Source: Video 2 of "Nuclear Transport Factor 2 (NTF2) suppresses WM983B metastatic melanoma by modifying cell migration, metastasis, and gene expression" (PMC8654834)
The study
The authors stably transfected the human metastatic melanoma line WM983B with a doxycycline-inducible construct for NTF2, a nuclear transport protein, and compared cells with different NTF2 levels in culture and in mice.

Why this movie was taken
It is one of a pair of scratch (wound healing) assays. Here the cells are the transfected line grown with 20 ng/ml doxycycline, which gives on average 7.8 times the NTF2 protein of the parental line; the companion movie shows the parental cells. Cells were grown to a confluent layer on a collagen-coated chambered coverslip and scratched with a pipette tip (the text implies the wider, P20 scratch). Cell division was not blocked. Single panel, bright-field, no fluorescent marker; the scratch is the vertical gap between two cell sheets. No clock or scale bar is visible. The supplement says imaging lasted twelve hours; the Methods say one image every 5 min, which does not match 99 frames over twelve hours, so the frame interval is uncertain.

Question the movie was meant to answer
How do the cells at and behind the scratch edges behave over time, and how far, if at all, does the gap change?

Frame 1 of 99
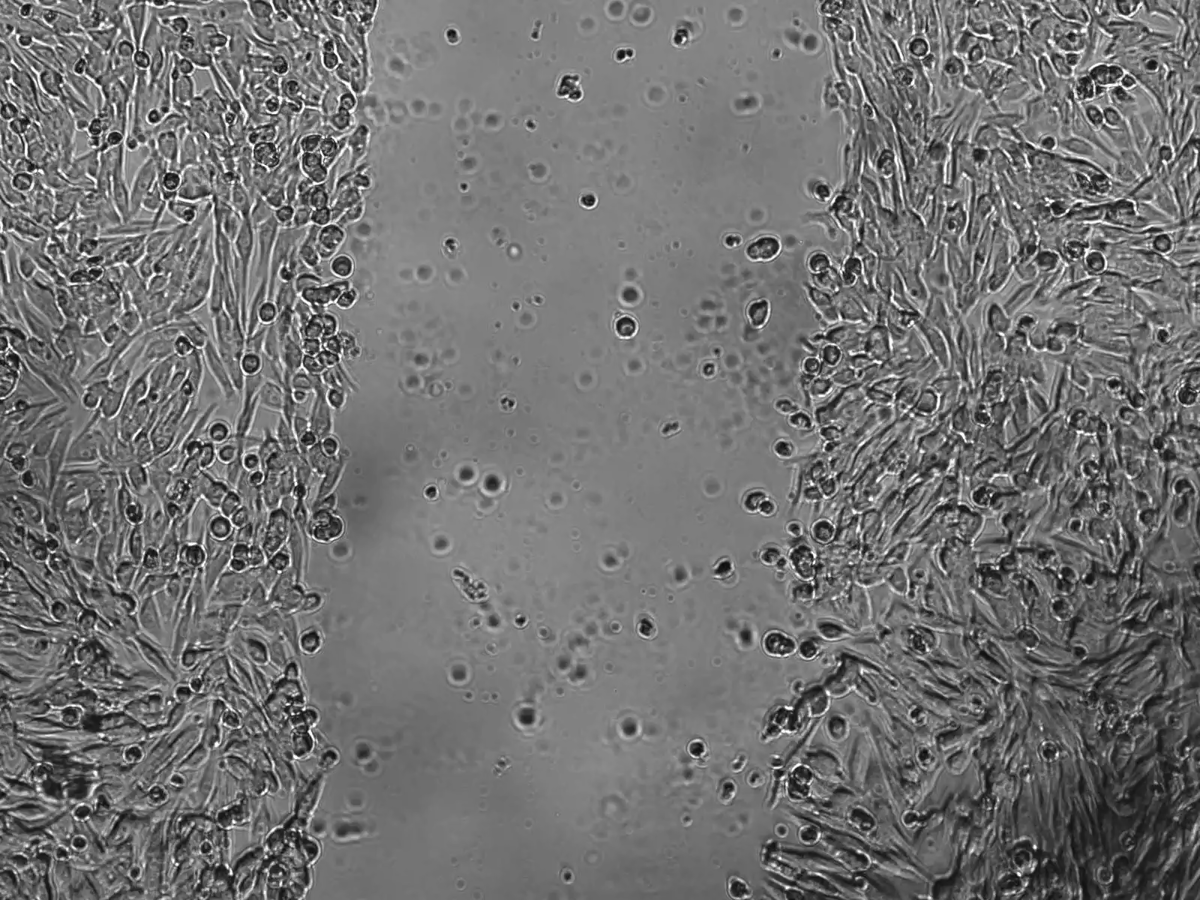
These are WM983B melanoma cells carrying extra NTF2, the protein that returns Ran-GDP to the nucleus. There Ran is recharged to Ran-GTP, which drives nuclear import and export. In other work, raising NTF2 slows import of large cargo and shrinks nuclei, so it could alter migration indirectly, but bright-field cannot report NTF2 or transport. The scratch gives cells a free edge: motile cells normally polarise toward it, push out actin-driven protrusions, grip the collagen and pull forward. Because division was not blocked, crowding from proliferation could also help fill the gap.

The wound is still freshly open, about two-fifths of the field wide, with no attached, spread cells bridging it. Behind both edges the spindle-shaped cells pack into a dense sheet, aligned in local bundles and swirls with only small spaces between them, a mesenchymal-like organisation rather than an epithelial cobblestone. Many edge cells are rounded or clumped, probably loosened or injured by the tip, and few show broad protrusions into the gap. Round cells within the sheet could be mitotic, dying or loosely attached; one frame cannot say. The scattered, often out-of-focus round bodies in the gap are probably detached cells and debris, not migrants.

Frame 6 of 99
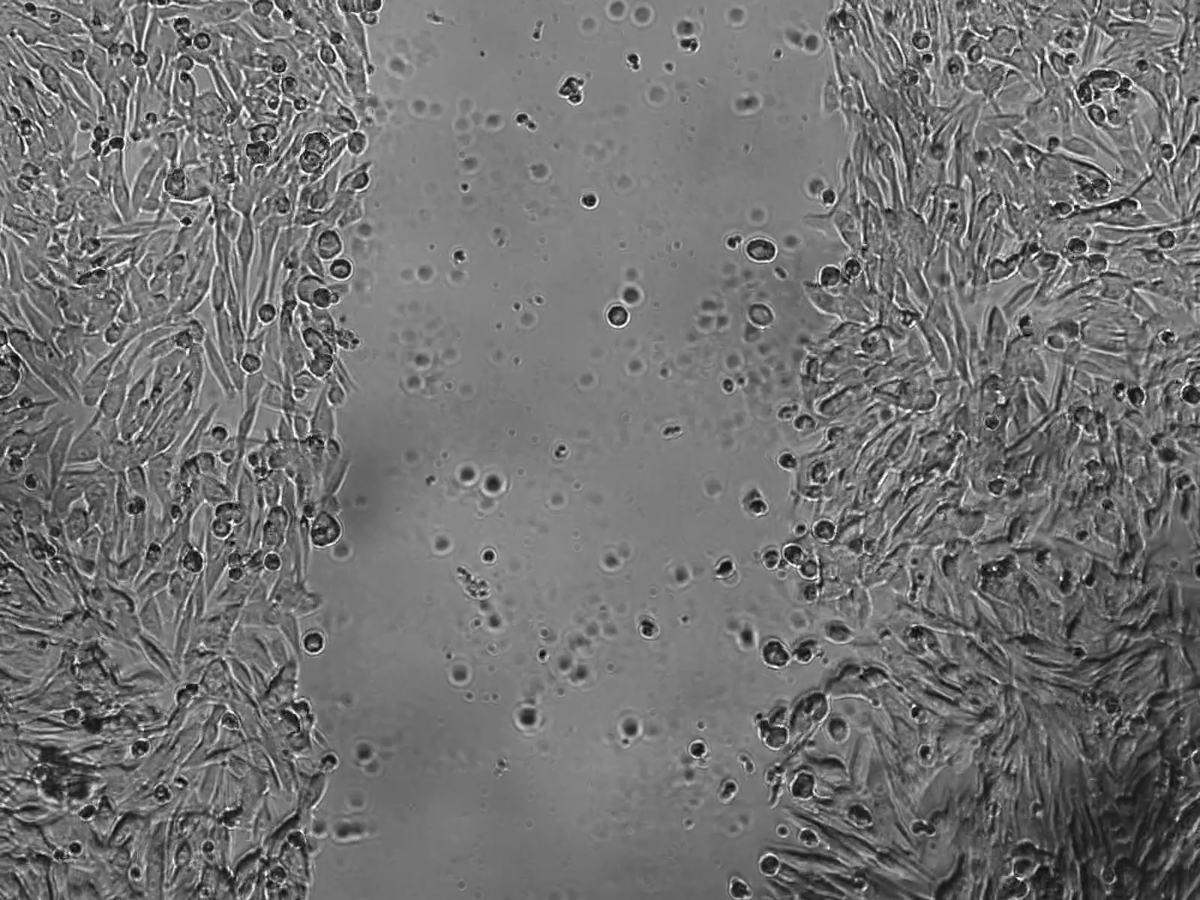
The sheets have not begun closing the wound. Both margins stay essentially where they were and no fully spread cell has entered the gap, so any polarisation toward the free edge has yet to become net advance. At either candidate frame interval, only about 25 to 40 minutes have passed, and edge cells may still be recovering from tearing and rebuilding their adhesions to collagen.

What does change is local tidying. Along the left margin, clusters of small spheres merge into fewer, larger bodies. They could be blebs that injured cells are drawing back in, or loosened cells settling against each other; I cannot separate these. On the lower right margin, a raised strand of cells shifts and smooths into an arch, probably a loosened strip of sheet relaxing or contracting. Behind the edges, spindle cells adjust position slightly but keep their bundles and swirls.

Many round bodies in the gap hold their places, so some probably rest on or weakly stick to the substrate. One near the right margin has already begun to flatten, the first sign that a cell left in the wound can respread.

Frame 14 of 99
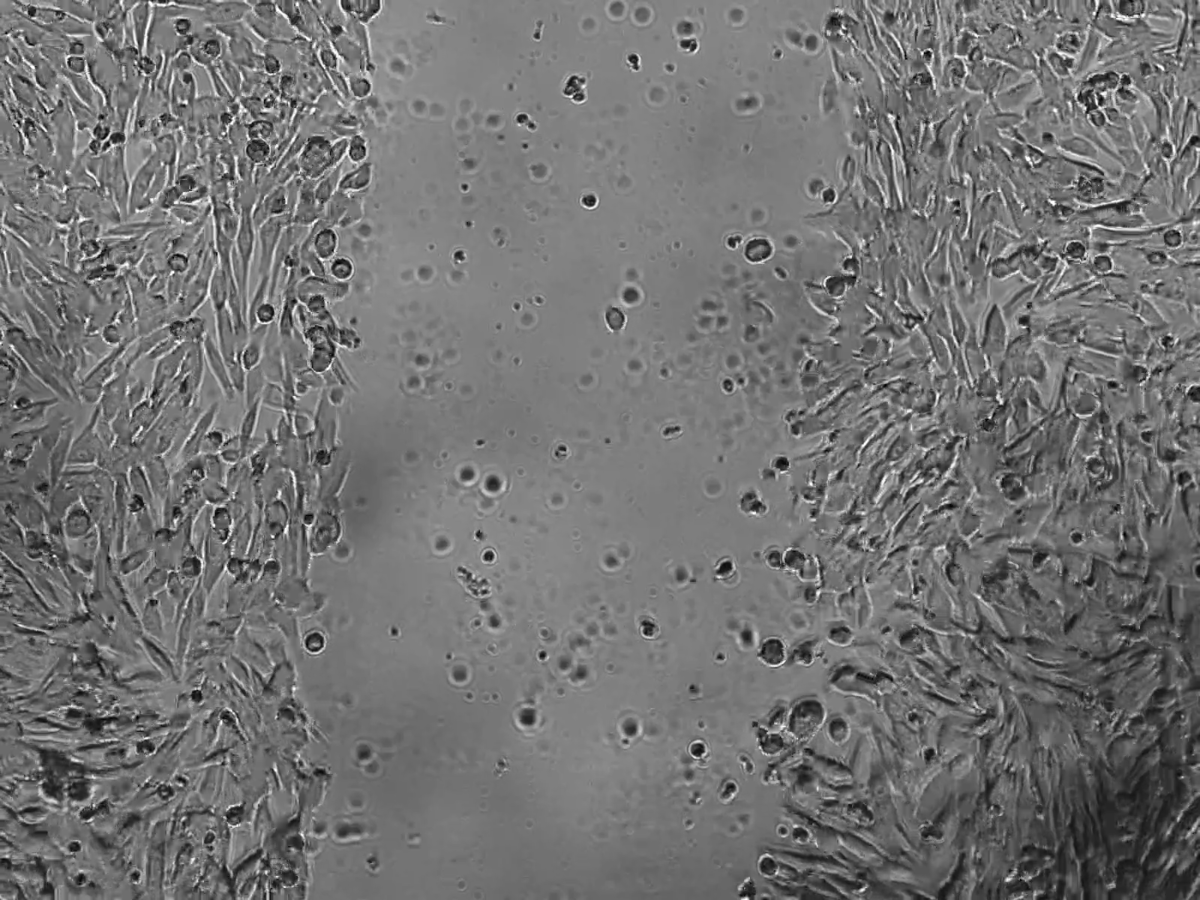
The sheets are still rearranging behind the wound rather than closing it: after roughly 65 to 95 minutes, both margins remain close to their starting lines. The edge cells are still mostly changing shape. Several round cells on the right margin flatten or disappear, and thin, pointed cells now stand out slightly from its upper part. This fits re-adhesion and early protrusion, although some of the lost round cells may have detached, and within the sheet part of the lost outline is image smoothing. On the left margin, the merged clusters keep consolidating into single large bodies.

In the gap, one isolated round cell becomes tapered and the flattening one near the right margin elongates, so at least some of these bodies are probably living cells starting to grip the collagen. That would seed the gap without any sheet advance.

The arch I read as a relaxing strip now looks more like separate cells: its outer part has rounded into a large, smooth body, perhaps a swollen, injured cell. Deeper in the sheets, spindle cells shift locally but show no coordinated flow toward the wound.

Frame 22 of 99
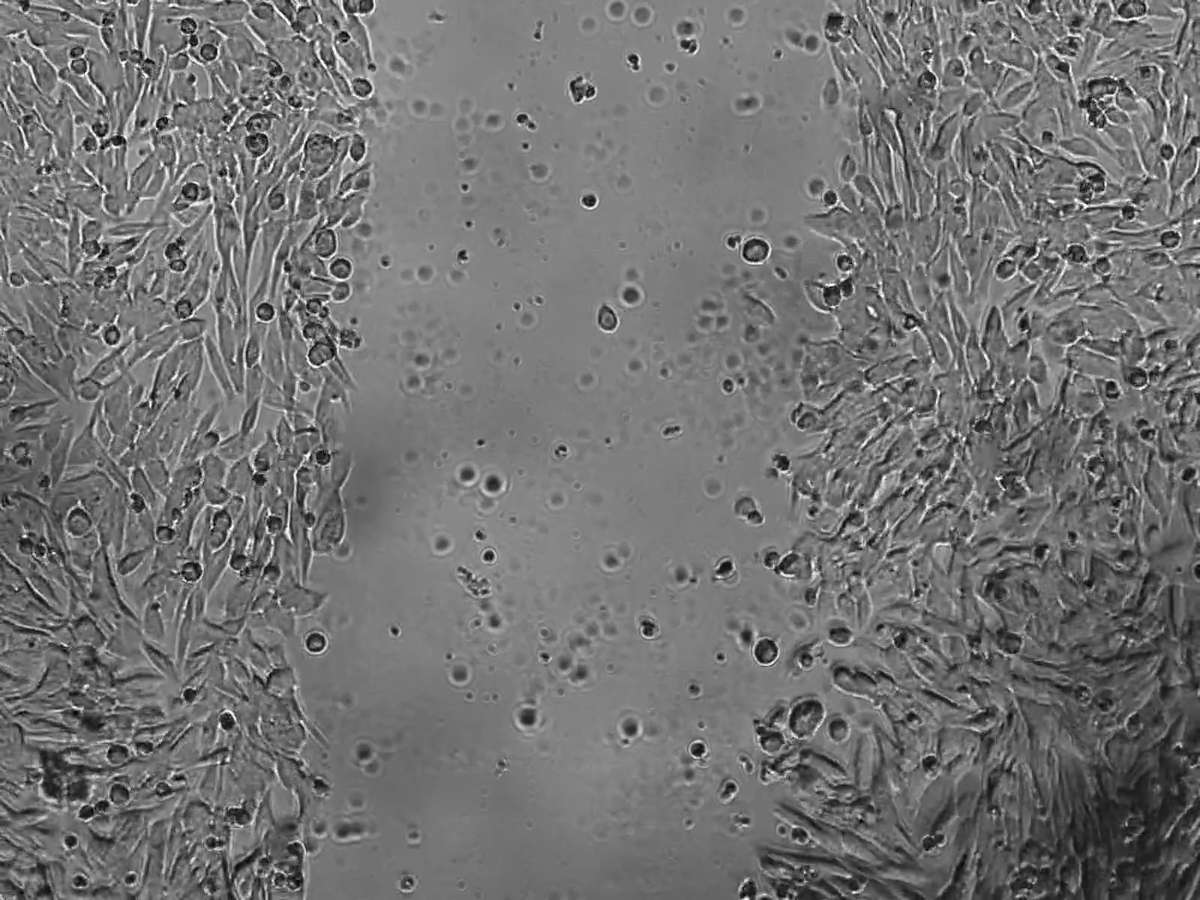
The edge cells are now beginning to spread and probe the wound, but this has not yet become sheet advance: after roughly 105 to 155 minutes, the gap is almost as wide as at the start. On the left margin, a cell flattens into a long wedge against the free edge, and others below it hold thin tips or sheets over bare collagen. On the upper right margin, fan-shaped or pointed fronts face the gap, and at the lower right corner elongated cells now point inward where a round cell sat. Such shapes fit actin-driven protrusion with new adhesions, still without enough traction to carry the neighbours.

In the gap, the tapered cell shifts only slightly, while the flattened one near the right margin becomes a clearer spindle, strengthening the case that some are living, attached cells. The swollen body persists, neither spreading nor collapsing. Behind the edges, spindle cells slide and change shape within their bundles, so motility appears local and largely undirected.

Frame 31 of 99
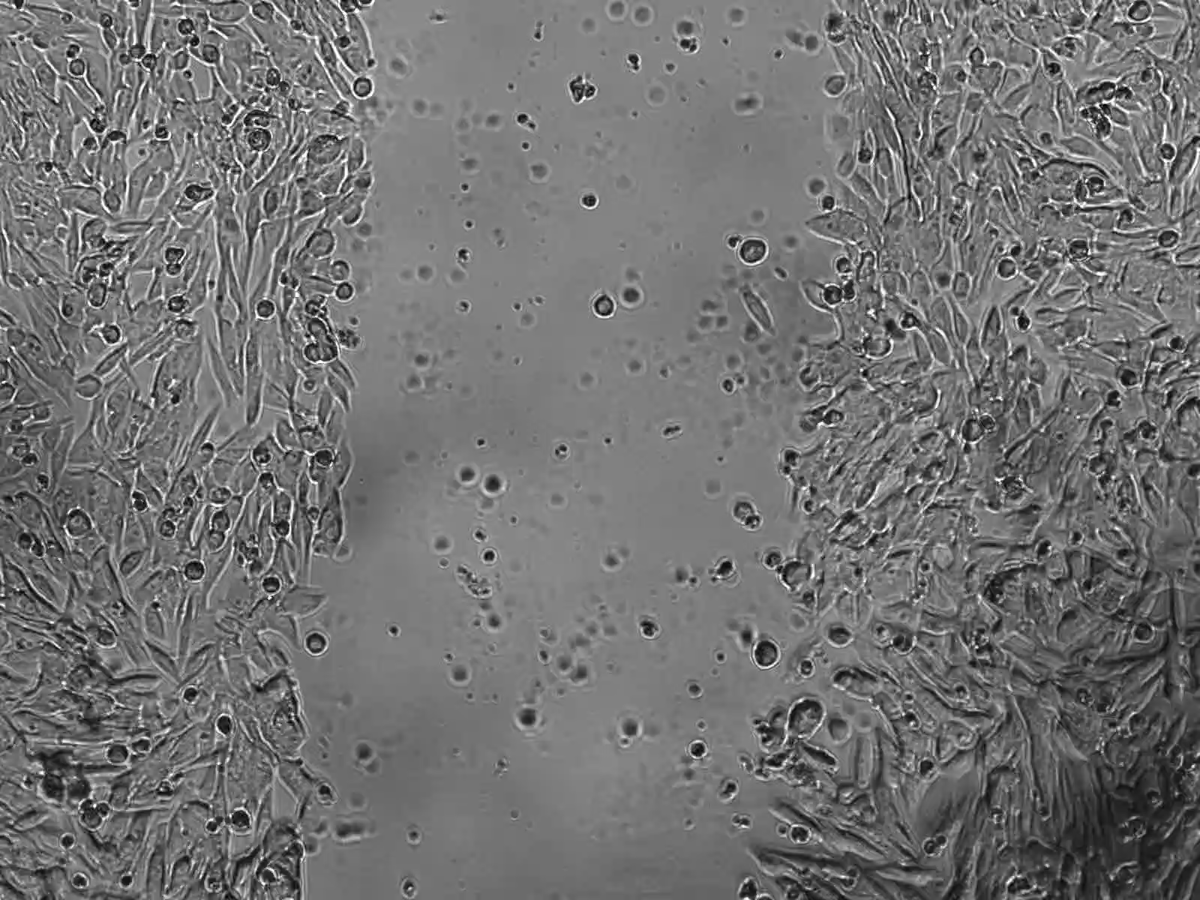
The edge cells keep spreading and anchoring, but their protrusions still do not become sheet advance: after roughly 150 to 220 minutes, both margins lie close to their earlier lines. On the upper right margin, a pointed front fills out into a broad, leaf-shaped cell facing the gap, and on the left a flattened fan-shaped cell holds its place over bare collagen. Probably these cells have adhesions to the collagen but remain held by crowded neighbours, or do not sustain polarity toward the wound.

In the gap, attachment goes both ways. The spindle near the right margin lengthens and becomes better defined, whereas the isolated tapered cell rounds up early in the interval and stays round. It may have lost its grip or entered mitosis; only later division or respreading could tell.

Within the right sheet, new rounded cells appear among the spindles, fitting mitotic rounding or local detachment. The surrounding cells keep shuffling locally, without a shared flow toward the wound.

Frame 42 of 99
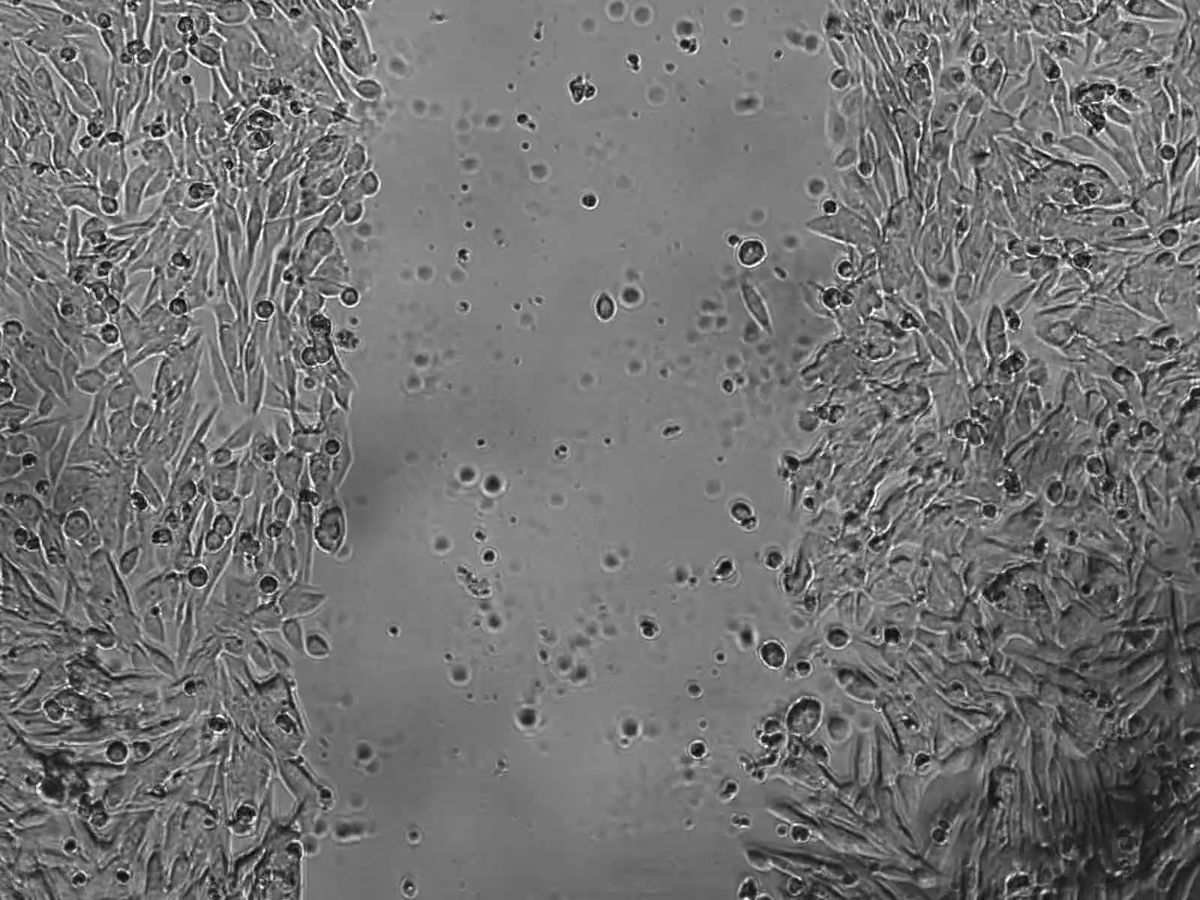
The edge cells continue to regain grip on the collagen, but the sheets still do not advance: after roughly 205 to 300 minutes both margins hold nearly the same lines. Beside the lower left margin, a round cell flattens into a teardrop on bare collagen, and a round cell at the upper left edge also loses its sphere shape. Both fit local respreading. It is not one-way, because other edge cells bulge or round up, and the leaf-shaped cell on the right margin keeps its front without moving forward.

The isolated round cell in the gap tapers, rounds and tapers again without visibly dividing. This weakens mitosis as the explanation for its rounding and favours unstable adhesion. The spindle near the right margin stays stretched but barely travels, so attachment alone is not producing migration.

Within the right sheet, one round cell becomes a cluster of small spheres, probably apoptotic blebbing, though blebbing around division is possible. Its neighbours keep shuffling locally.

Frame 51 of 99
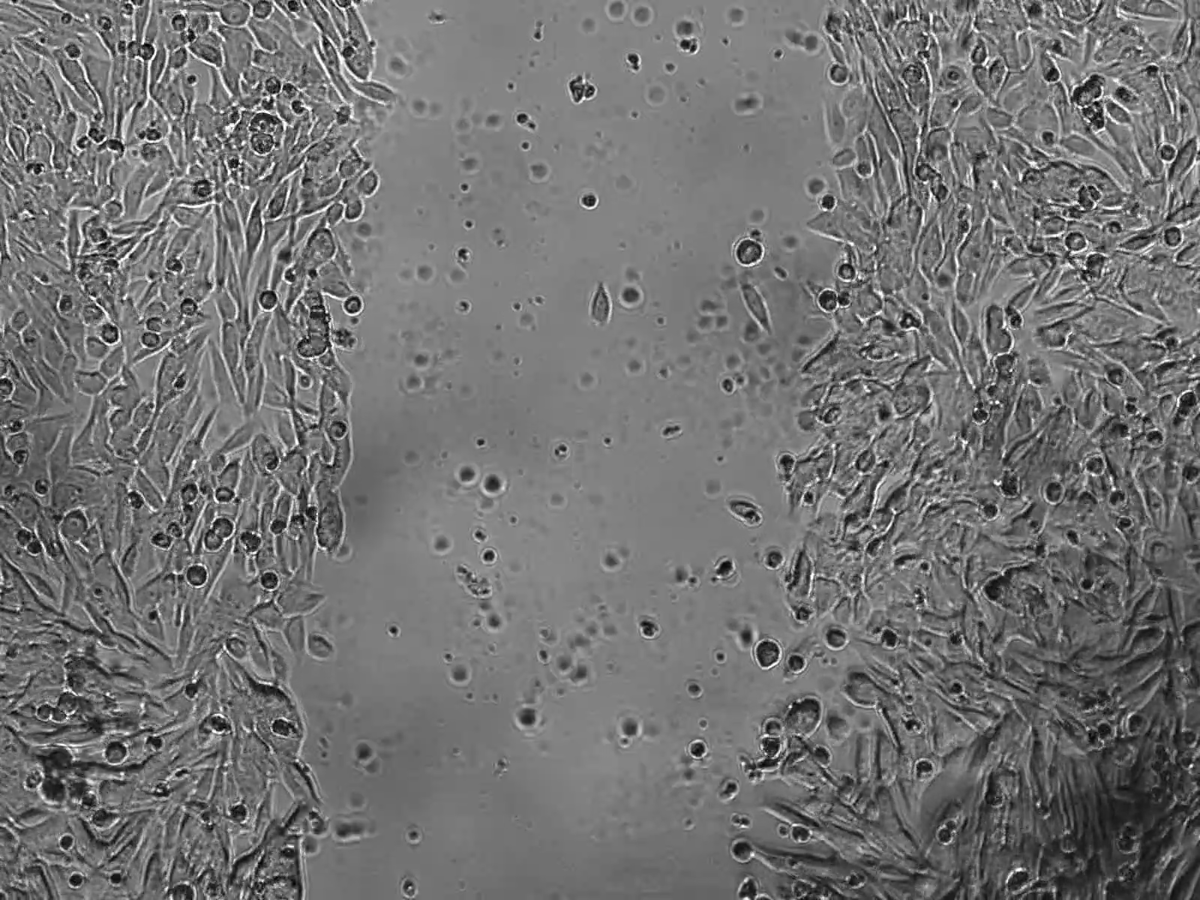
The cells are gaining grip on the collagen one at a time, while the sheets still do not advance: after roughly 250 to 365 minutes, the gap remains nearly as wide as before. At the top of the left margin, an edge cell stretches into a tapered process over bare collagen, probably through actin-driven protrusion and new adhesion. Its neighbours do not follow, and the leaf-shaped cell opposite still holds its place.

In the gap, the isolated cell that kept rounding and tapering now flattens into a pointed spindle, and another body nearer the right margin elongates. The first has still not divided, which further favours unstable adhesion over mitosis. Both barely travel, like the older spindle nearby, so spreading is still not becoming sustained migration.

Within the right sheet, the cluster of small spheres persists as a changing group instead of resolving into two spread daughters, modestly favouring cell death. Surrounding spindle cells keep shifting locally without a common direction.

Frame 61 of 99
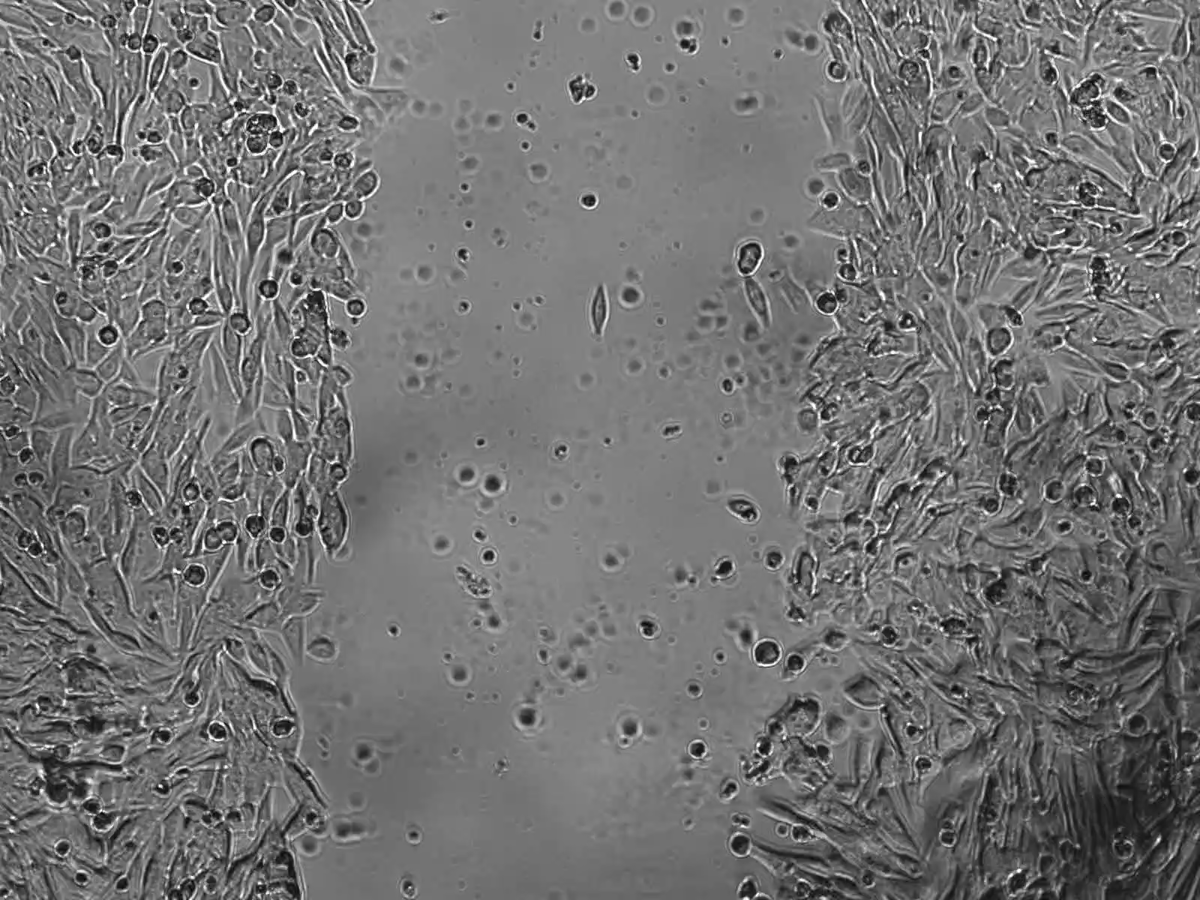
The sheets are renewing and losing cells in place instead of moving into the wound: after roughly 300 to 440 minutes, both margins still hold close to their starting lines. Just behind the right margin, a cell rounds up and becomes a close pair of rounded cells. This sequence, over a few tens of minutes, fits mitosis, so these cells can probably still divide, though its daughters have not yet respread. Deeper in the same sheet, another cell breaks into a granular cluster, more like apoptotic blebbing. On the lower right margin, the swollen body loses its smooth outline and shrinks unevenly, supporting injury.

Single cells at the edges do begin to leave it. On the upper left, the edge cell flattens into a thin, broad sheet over bare collagen, with dark spots, probably nucleoli, inside the flattened part, so its body is following the protrusion. Opposite, a fan-shaped edge cell below the leaf-shaped one probably reaches further out, as a narrow outline appears in front of it, next to the older spindle.

In the gap, that older spindle slides a short way along the wound, not across it. The isolated cell lengthens in place, and the large round cell beside the older spindle becomes oval and changes its tilt; early spreading or division could explain that.

